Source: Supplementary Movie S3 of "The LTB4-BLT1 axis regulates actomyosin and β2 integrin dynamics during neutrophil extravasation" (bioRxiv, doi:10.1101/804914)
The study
The authors inject heat-killed E. coli bioparticles into the hind footpad of anaesthetised mice, transfer labelled bone-marrow neutrophils through the tail vein, and image the footpad by two-photon intravital microscopy. They ask what making LTB4 and sensing it through its receptor BLT1 do in neutrophils.

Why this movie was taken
It compares donor neutrophils of three genotypes. All recipients are Alox5-/- mice, which cannot make LTB4. Panels, left to right, are labelled by donor: WT, Alox5-/- (no LTB4 production), Blt1-/- (no BLT1 receptor). Green: transferred neutrophils (CellTracker Green CMFDA, cytosolic dye). Blue: blood vessels (anti-CD31). Maximum projections of 20-25 planes, 3 µm apart, about 6-10 s between frames, starting about 1.5 h after injection, for about 15-20 min. Each panel has its own clock (min:sec); these differ in the last frame (about 14:44, 11:12 and 19:10). Scale bar 50 µm.

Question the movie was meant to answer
How do the transferred neutrophils behave in and around the vessels, and does this depend on donor genotype?

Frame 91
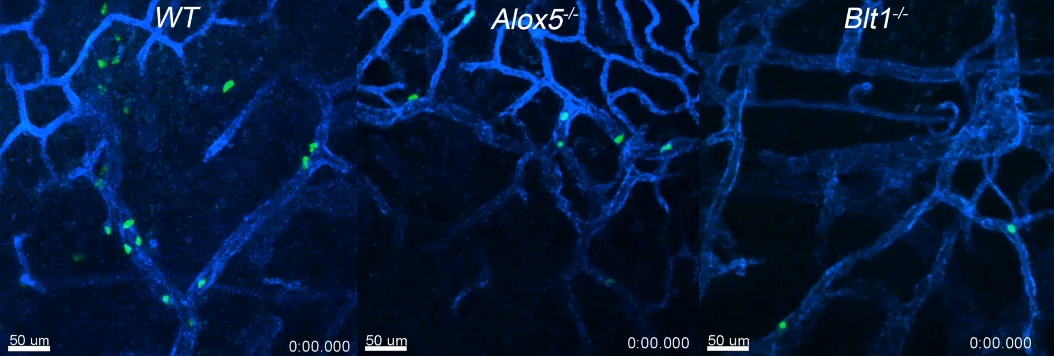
Inflamed footpad skin recruits neutrophils from its small vessels. In inflamed tissue generally, neutrophils roll on activated venular endothelium, arrest through integrins, crawl, cross the wall and its basement membrane, then migrate toward the stimulus, here killed E. coli. Neutrophils can amplify this recruitment by making LTB4 through 5-lipoxygenase (Alox5) and sensing it through BLT1. Because the recipients cannot make LTB4, the donor cells are essentially its only source: WT donors can make and sense it, Alox5-/- donors can sense it but have none to sense, and Blt1-/- donors can make it but not respond through BLT1. The comparison therefore asks which steps depend on this relay.

About 1.5 h into the response, recruitment is already under way. WT neutrophils, roughly fifteen or more, mostly line the wider CD31-marked vessels, probably venules, some in small groups, while a few lie apart from any labelled vessel and have probably already exited. The handful of Alox5-/- cells lie on or beside vessels, some rounded and some tapered, and only two clear Blt1-/- cells are present, both on vessels. Projection cannot separate cells inside a vessel from those pressed against it, and different vascular beds or donor delivery could explain the counts, so movement must be the test.

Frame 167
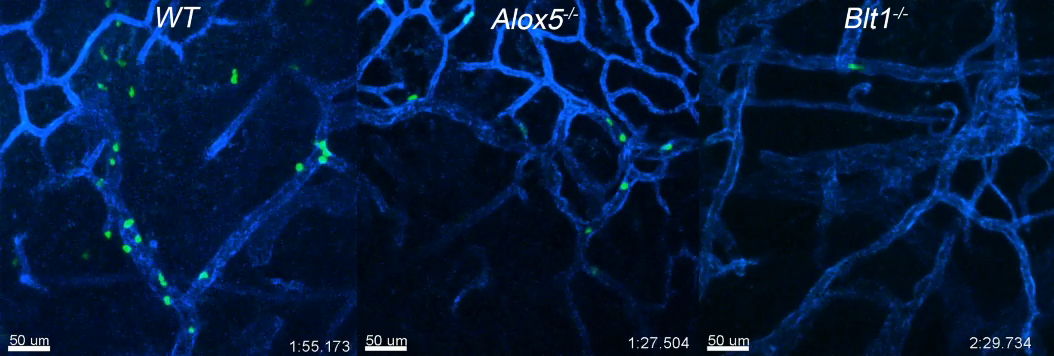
WT neutrophils build a group inside the venule by stopping one after another. At the right-hand branch point, where two cells already sat at the margin, single newcomers lodge at about 0:32, 0:50 and 1:22, and by 1:55 the cluster has roughly doubled in area and lies within the CD31-marked outline. Such holding is probably integrin-mediated; LTB4 could favour stopping beside neighbours, but branch-point flow or local adhesion molecules could too. The mid-vessel group and one cell on each limb just above the lower junction also keep their places. One presumably extravasated WT cell moves only about 13 µm, a slow crawl. No wall crossing is completed.

Alox5-/- neutrophils also hold on. Three early cells barely move, one leaves, and another stays at a vessel fork from about 0:38, so arrest here does not strictly need LTB4.

Blt1-/- neutrophils keep passing through. Both initial cells leave their places within 24 s, and two later ones can be followed step by step along the upper vessel at about 4-5 µm/s, consistent with rolling. Because both mutant conditions should lack LTB4–BLT1 signalling, their difference may partly reflect vascular bed or inflammation.

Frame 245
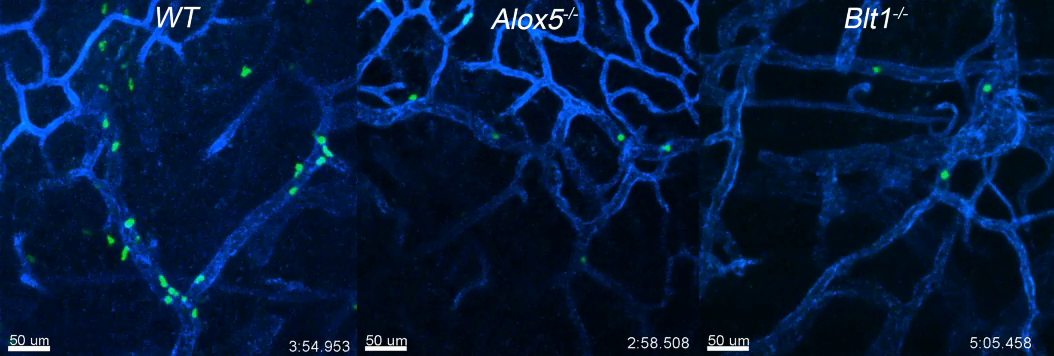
A WT mid-vessel neutrophil begins to leave the venule. Held in place since the start, it shifts outward from about 1:50, and by 3:54 it is elongated with about 80% of its area beyond the CD31-marked edge and its rear still at the wall, while its long-arrested neighbour stays fully over the vessel. Transmigration is the simplest reading, although a cell already on the outer face would look alike in projection. The branch-point cluster persists with a second small group beside it. At the lower junction one cell on each limb holds, while rows of others stream past within seconds and about six line up at 3:54, so crowding there is mostly traffic and need not reflect chemoattraction. The isolated tissue cell moves about 14 µm.

Three Alox5-/- neutrophils stay put, and another rolls past an arrested neighbour at about 2 µm/s. The fork cell lets go after about 2:09 and travels some 80 µm up the right limb by 2:34, so arrest without LTB4 can be reversible.

One Blt1-/- neutrophil turns off the upper vessel and holds at the plexus margin from about 4:23 to at least 5:05, so stopping does not strictly need BLT1; another crosses the plexus in about 20 s. Part of the interval replays; the clocks give the true order.

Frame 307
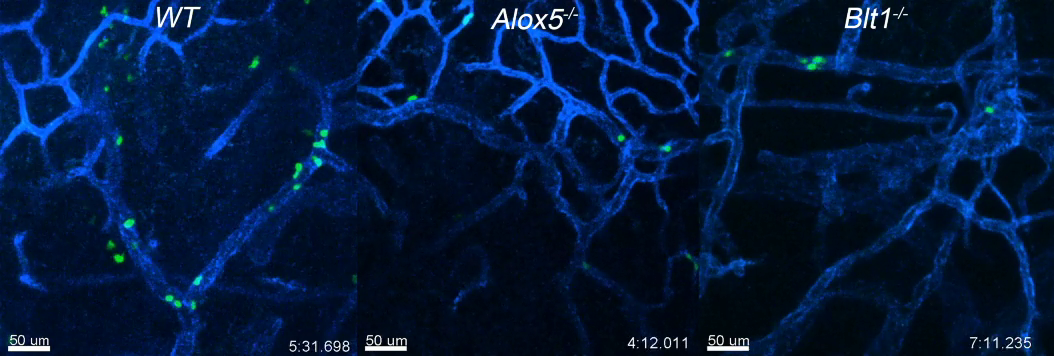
The WT mid-vessel neutrophil finishes leaving the venule. By 4:36 its body lies wholly beyond the CD31-marked edge, nearly 3 minutes after it began to shift, and a thin strand still ties it to the wall until about 5:31. This is probably its stretched rear (uropod), whose integrin bonds are among the last to detach during extravasation (PMC10431918). At the branch point, two clustered cells begin to reach toward the opposite margin, while the neighbouring group holds. The two limb cells at the lower junction stay as others turn over around them. The isolated tissue cell crawls roughly 14 µm.

Blt1-/- neutrophils can be captured. One enters the plexus from the side at 6:29 at about 3.5 µm/s and slows over some 40 s until it hardly moves at 7:11, passing from rolling toward adhesion without BLT1. The earlier plexus-margin cell instead lets go after 5:47 and rolls through the lower junction and along the branch at about 5 µm/s. On the upper vessel, trains of cells pass through, so scarce supply cannot fully explain how few are held.

The three long-arrested Alox5-/- neutrophils stay put as others appear briefly, so stable adhesion persists without LTB4. Vascular bed or inflammation, or BLT1 responding to another ligand, may explain why the mutants differ.

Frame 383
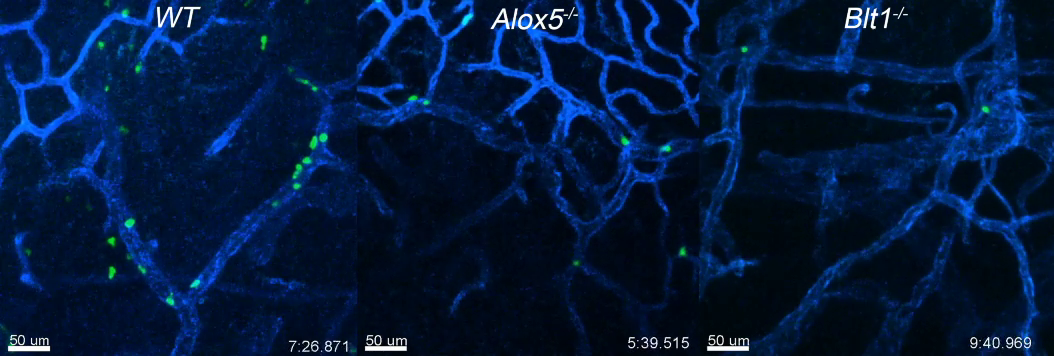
WT neutrophils at the branch point now appear to be leaving together. One that held in the lumen stretches across the vessel margin between 5:31 and 6:08 and by about 6:45 lies along its outer side; a second shifts to the same margin just below. Their group's overlap with the CD31-marked vessel falls from nearly complete to about 80%. Because newcomers had stopped at this site one by one, exit through a shared stretch of wall is the best reading, though projection cannot prove it. In the tissue, the isolated cell elongates and crawls 25-30 µm, roughly twice its earlier pace, probably through actin-driven polarity, and the cell that left the mid-vessel crawls about 20 µm away. The lower junction empties to its two long-resident limb cells.

The Blt1-/- plexus cell stays put from 7:11 to 9:40, shifting only about 5 µm, so firm adhesion is possible without BLT1. Otherwise the population turns over: the trio on the upper vessel is gone by 7:35, and later cells occupy changing sites.

Alox5-/- neutrophils combine three lasting arrests with apparent rolling, as one cell passes an arrested neighbour at about 2 µm/s. Adhesion therefore occurs in all three genotypes; sustained grouping and visible exit are seen only in WT.

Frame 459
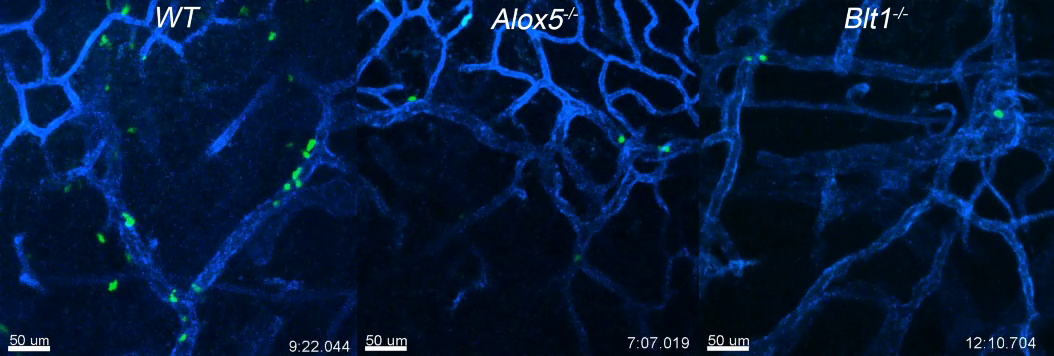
Part of the WT branch-point group moves out of the venule while another member lets go inside it. The group's overlap with the CD31-marked vessel falls from about 80% to 33%, as two cells come to lie beyond the margin. A rounder neighbour that had stayed over the lumen detaches at about 9:08 and moves downstream past the lower group. Cells arrested side by side thus have different fates. Another cell joins the long-arrested mid-vessel cell by 9:22. Three cells just below the lower junction at 8:08 are mostly gone by 8:26. The tissue cells crawl on by only 10-17 µm; the isolated one has slowed.

Two Blt1-/- neutrophils travel together along the upper vessel from 10:58 to 12:10, covering over 200 µm at about 3-4 µm/s. That is far slower than free flow usually carries cells and fits rolling, probably on selectin bonds. Their gap shrinks from about 65 to under 20 µm, so cells can come together without BLT1, perhaps only because rolling speeds vary. The plexus cell now creeps about 15-20 µm in 2.5 min, back toward where it entered and so probably upstream, which fits active crawling.

Three Alox5-/- neutrophils remain arrested; another, lower on the right, holds until about 6:25, then disappears.

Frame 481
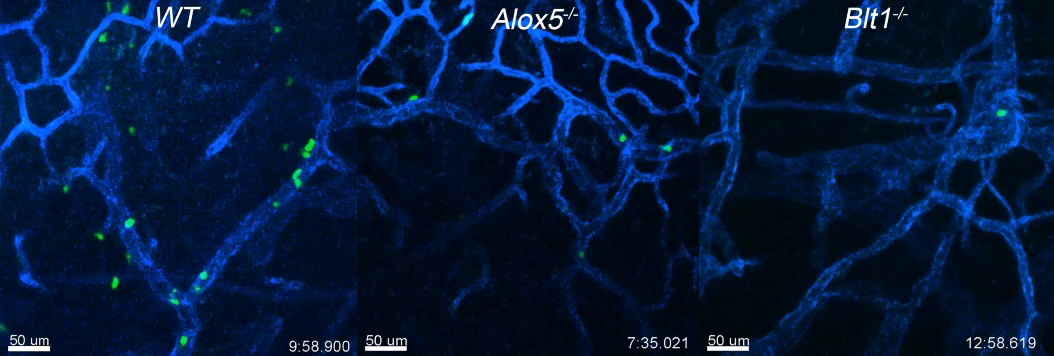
WT neutrophils now show clear rolling into a venular confluence. One leaves the region of the branch-point row and descends the right limb, covering about 110 µm from 9:31 to 9:58 at roughly 4 µm/s, while another probably descends the left limb at similar speed. Movement from both limbs toward the junction fits draining venules and helps explain its repeated crowding: three or four cells line up there at 9:49 and have largely dispersed by 9:58. Merging traffic could produce this without chemoattraction. Two small groups hold at the branch point, but the mid-vessel newcomer left by 9:31, so its joining was brief.

The Blt1-/- pair keeps rolling at about 2.5-3.5 µm/s and leaves the field by 12:40; its gap widens again, favouring variable speeds over mutual attraction. WT rolling is therefore comparably fast, so these cells give no sign that BLT1 sets rolling speed. The plexus cell creeps about 5 µm.

Three Alox5-/- neutrophils remain arrested, while a fainter one below shifts only about 6 µm.

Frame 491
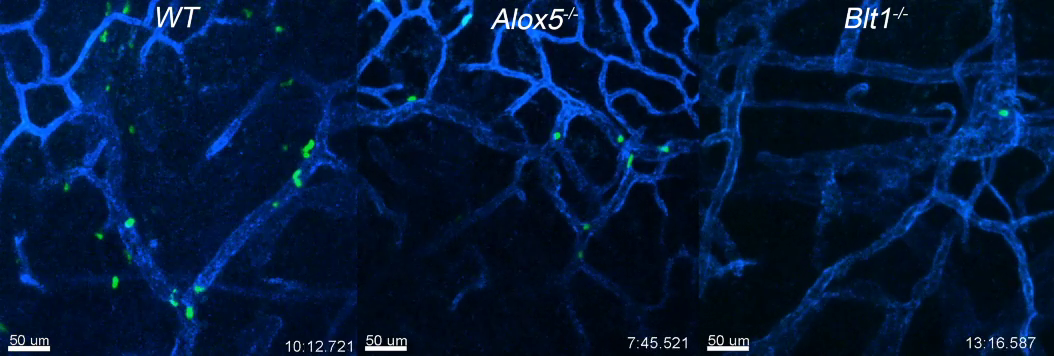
Alox5-/- neutrophils arrive in a burst, so delivery in this field comes in pulses. Within 10.5 s at least three cells appear on the vessel loop beside the long-arrested ones. One on the lower left limb holds its place between 7:38 and 7:42. By 7:45 a cell, probably the same one, lies about 30 µm nearer the fork, which fits stop-and-go rolling on short-lived bonds. The other sightings higher on that limb cannot be joined into one track. An elongated newcomer beside an arrested cell may be deformed by flow or smeared by motion during the scan, and one appearance does not show recruitment by its neighbour. All three arrested cells hold, and so does the fainter cell below the fork.

In WT, the neutrophil that came down the right limb enters the confluence at about 3 µm/s, passing the two long-resident limb cells without stopping, while the cell below the junction leaves. Rolling cells therefore need not stop beside arrested ones. The branch-point groups hold.

Among Blt1-/- cells, only the plexus cell remains visible, almost still for 18 s, with no new arrivals.

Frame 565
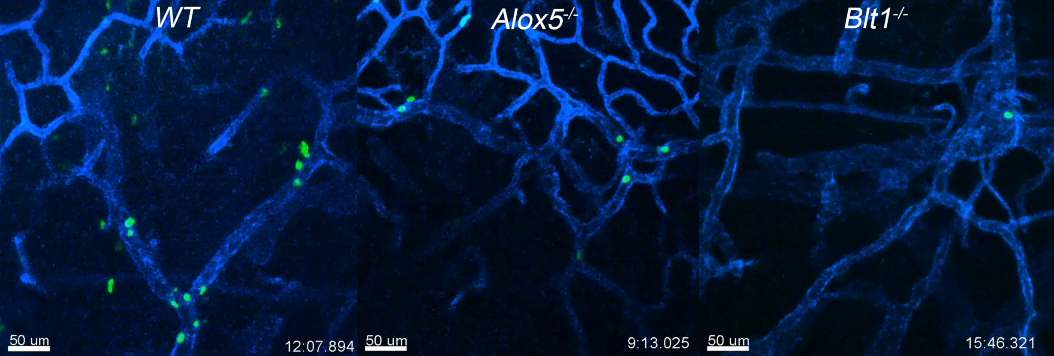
Alox5-/- neutrophils show that cells can slow and settle beside an arrested neighbour without LTB4. On the upper-left vessel, a cell approaches a long-arrested one between 8:17 and 9:13, slowing from about 1 to 0.5 µm/s and ending roughly 15 µm away, probably shifting from rolling toward adhesion or crawling. Another newcomer holds below the right-hand fork for nearly a minute. The three long arrests and the fainter cell persist. A line of three cells beside one arrest at 8:59 has gone by 9:13, so passing pulses still form only brief groups.

A WT neutrophil holds on the right limb until about 10:54, then detaches and rolls to the confluence at 1-3 µm/s, so arrest is reversible here too. Another, probably extravascular, crawls about 30 µm. The branch-point groups hold, and traffic refills the confluence.

On the left vessel, what is probably one Blt1-/- cell rolls at only about 1 µm/s before disappearing, so slow rolling needs no BLT1. The plexus cell barely moves.

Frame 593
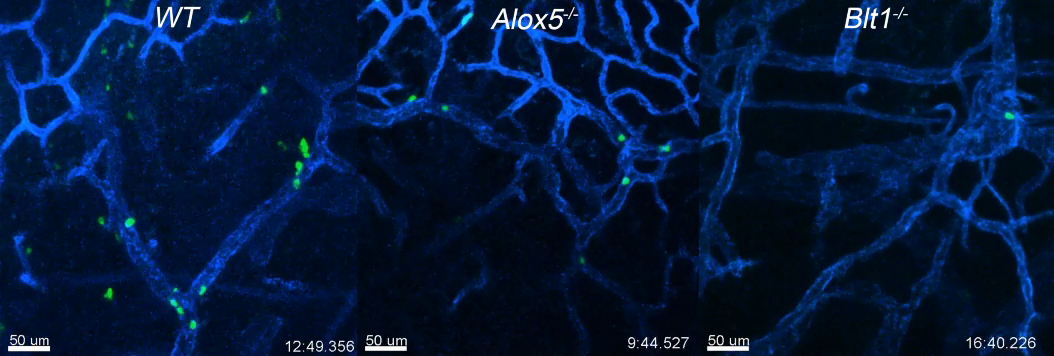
Alox5-/- neutrophils show that contact with an arrested neighbour can be brief and does not commit a cell to stay. On the upper-left vessel, the slowing cell reaches its long-arrested neighbour by about 9:16, and the two overlap for nearly 20 s. They separate by 9:41, and one moves roughly 25 µm farther in the next 3.5 s, about 8 µm/s. My earlier reading that this cell was settling was therefore premature. Its adhesive bonds probably gave way under flow, although overlap leaves it uncertain which cell departed. The other three Alox5-/- cells and the fainter one hold.

WT neutrophils behave similarly on the mid-vessel wall: one beside the long-arrested cell detaches after 12:12 and heads for the confluence at a comparable speed, and another visits around 12:35. At the confluence at least two cells hold while others drain away; the branch-point groups persist. Brief stops are thus common to both genotypes, with sustained groups still clearest in WT. The WT tissue cell shortens and moves only about 10 µm.

The Blt1-/- plexus cell stays put, without visible newcomers.

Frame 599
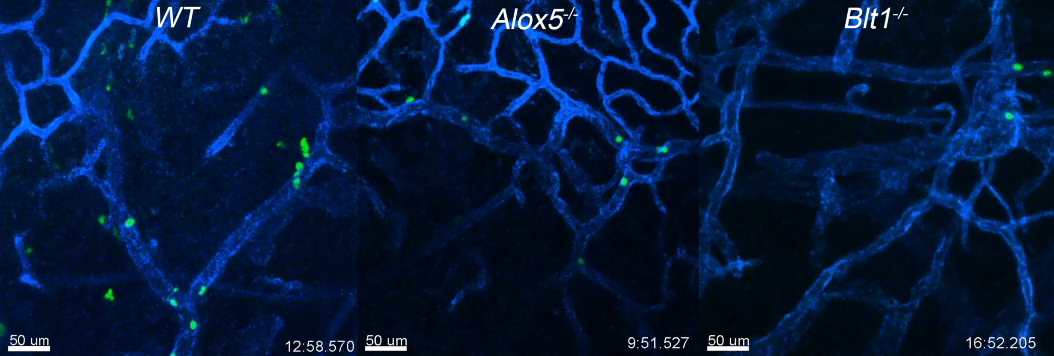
Neutrophils that let go of the wall remain in transient contact with it. The Alox5-/- cell that separated from its arrested neighbour does not enter free flow: it covers about 27 µm along the vessel in 7 s, at roughly 4 µm/s, about half its speed just after detachment. It has probably resumed rolling on short-lived bonds, which need no LTB4. Its neighbour and the other arrested cells hold.

In WT, one cell leaves the group at the confluence, travels about 20 µm downstream in 4.6 s, passes close beside a stationary neighbour and is gone by 12:58. Three cells there hold, so release is individual rather than collective. The branch-point groups persist.

Blt1-/- traffic resumes on the upper vessel: one cell appears at the field margin by 16:46 and two are present by 16:52. If the leading cell is the first arrival, it moved at about 6 µm/s, but identity is uncertain. The earlier gap was therefore a pause in delivery. The plexus cell stays put.

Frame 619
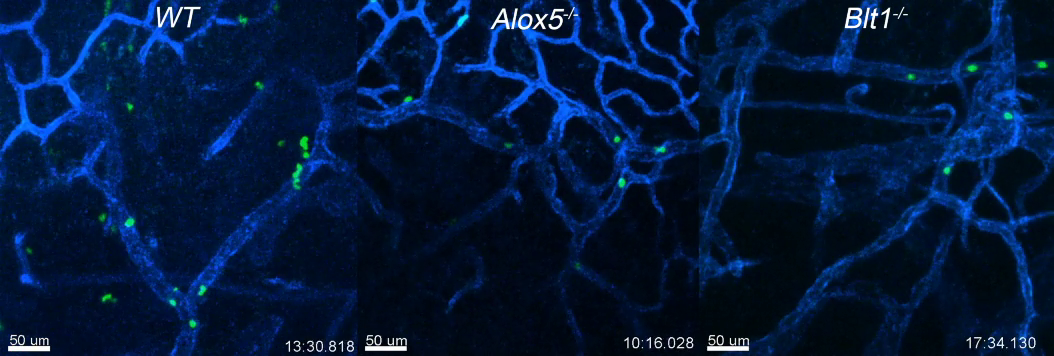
Blt1-/- neutrophils show that capture, slow rolling and brief holding can occur without BLT1. On the upper vessel the leading cell covers about 125 µm in 42 s, slowing from over 3 to below 2 µm/s. What is probably its follower pauses for about 6 s and then moves on, and a third cell enters by 17:34. Another neutrophil streaks past the plexus at 17:10; probably the same cell lies about 60 µm farther on by 17:22 and holds until at least 17:34. That hold is too short to call firm arrest. The plexus cell stays adherent.

The released Alox5-/- neutrophil rolls in steps, peaking near 6 µm/s, then almost stops by 10:16, presumably as new bonds load. The other arrests hold, although the faint lower cell is dimming, perhaps by changing depth.

In WT, three confluence neutrophils and the branch-point groups hold without visible turnover for 32 s, so these groups can persist through a lull in traffic. The tissue cell elongates but hardly advances.

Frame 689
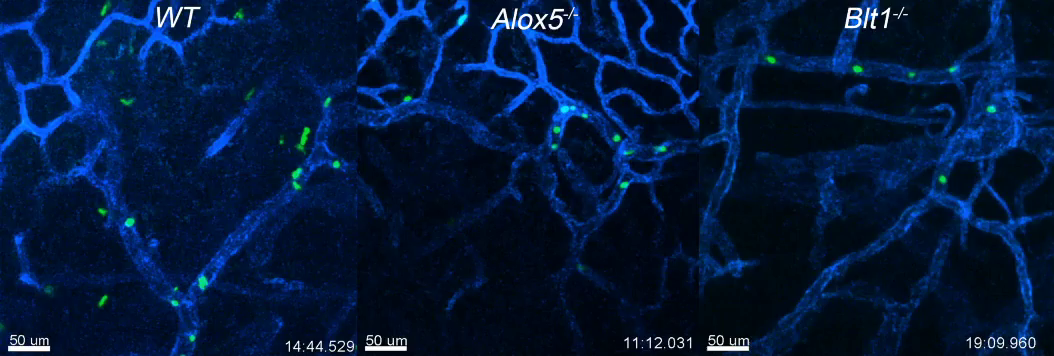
Blt1-/- adhesion proves lasting but breakable. The cell below the plexus stays from 17:22 to the end, creeping only about 12 µm, so it has arrested firmly. The plexus cell crawls about 20 µm back the way it had come, then probably lets go after 19:33, covering about 12 and 30 µm in two successive 6 s steps, which ends roughly 13 minutes on the wall. Its return to rolling speed suggests it had remained inside the vessel. Above them, successive cells keep rolling at roughly 1-4 µm/s, with short pauses, so adhesion remains the exception here despite ample traffic.

The stepwise Alox5-/- roller barely creeps until about 10:40, moves on, and is lost among a new pulse that brings about four cells onto the loop by 11:12; most have left by 11:22. The established arrests hold.

In WT, the upper branch-point group now lies wholly outside the CD31-marked edge, still close together, while the lower group holds at the wall. Two newcomers enter the branches at 14:21, slow and hold to the end. One tissue neutrophil bends and re-extends with little displacement, probably actin-driven probing.

Rolling and arrest thus occur in all three genotypes, but exit and tissue crawling are visible only in WT. This fits LTB4-BLT1 acting after capture, although single fields with different vessels cannot establish it.

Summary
Neutrophils recruited to inflamed skin roll along venules, arrest and may exit into tissue; LTB4 made and sensed by neutrophils could reinforce these steps. WT cells stopped one after another at a venular branch point (0:32-1:22), and single cells left the wall for the tissue. A mid-vessel cell shifted outward from about 1:50, lay wholly beyond the CD31-marked edge by 4:36, stayed tied to the wall by a thin strand until about 5:31, then crawled away. From 5:31 to 9:40 branch-point cells moved beyond the edge too, while a neighbour detached and rolled off at about 4 µm/s (9:08-9:58). Two cells held at the confluence nearly throughout as traffic filled and emptied it. Tissue cells crawled in bursts (5:31-7:26).

Three Alox5-/- cells stayed arrested from start to end (11:33), and a fourth from about 8:10. Others rolled in pulses (7:35-7:45, near 11:12), and closeness to an arrested neighbour did not hold them (9:16-9:41).

Blt1-/- cells mostly rolled through at 1-6 µm/s (10:58-12:40, 16:46-19:45). One paused at the plexus margin (4:23-5:47); one slowed there from 6:29, adhered and crawled until about 19:33; another held from 17:22.

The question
The movie answers partly. All three genotypes roll and can arrest, so neither step strictly requires LTB4-BLT1 signalling here. Lasting groups, apparent exit and tissue crawling occur only in WT: at sampled times two to eight WT cells lay clear of labelled vessels, and no interior mutant cell did. Alox5-/- cells hold mainly as singles, and Blt1-/- cells mostly pass through. This fits LTB4-BLT1 acting after capture, on grouping, exit or migration. The companion movie in Blt1-/- recipients, which can make LTB4, supports this: Alox5-/- donors gather and leave vessels there, whereas Blt1-/- donors remain few. It is not proof, because there is one field per genotype, vessels and delivery differ, and WT tissue cells were present at the start. Projection cannot prove a crossing, and no WT-to-WT attraction was demonstrated.

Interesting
First, the WT branch-point cells shift out across one stretch of wall and then stay together outside (5:31-15:12). In TNF-stimulated muscle, more than three neutrophils in succession commonly leave at one hotspot, often near a mast cell (PMC9672103). I am fairly sure of the shift, less of a shared exit site. Optical sections with labelled basement membrane, pericytes and mast cells would test this.

Second, the exiting mid-vessel cell trails a strand for about a minute (4:31-5:31). CD31 signalling helps the rear of such a cell detach (PMC10431918), so the anti-CD31 label might itself prolong the tether, which is a guess. A different vessel label would test it.

Third, some cells hold for many minutes (three WT and three Alox5-/- positions nearly throughout, one Blt1-/- cell for about 13 min), while neighbours stop only briefly. They may sit on adhesive niches or stall before crossing. I am fairly sure of the persistence, but the cause is a guess. Integrin-blocking antibodies, ICAM-1 staining and co-transfer of differently labelled genotypes into the same vessels could distinguish these.

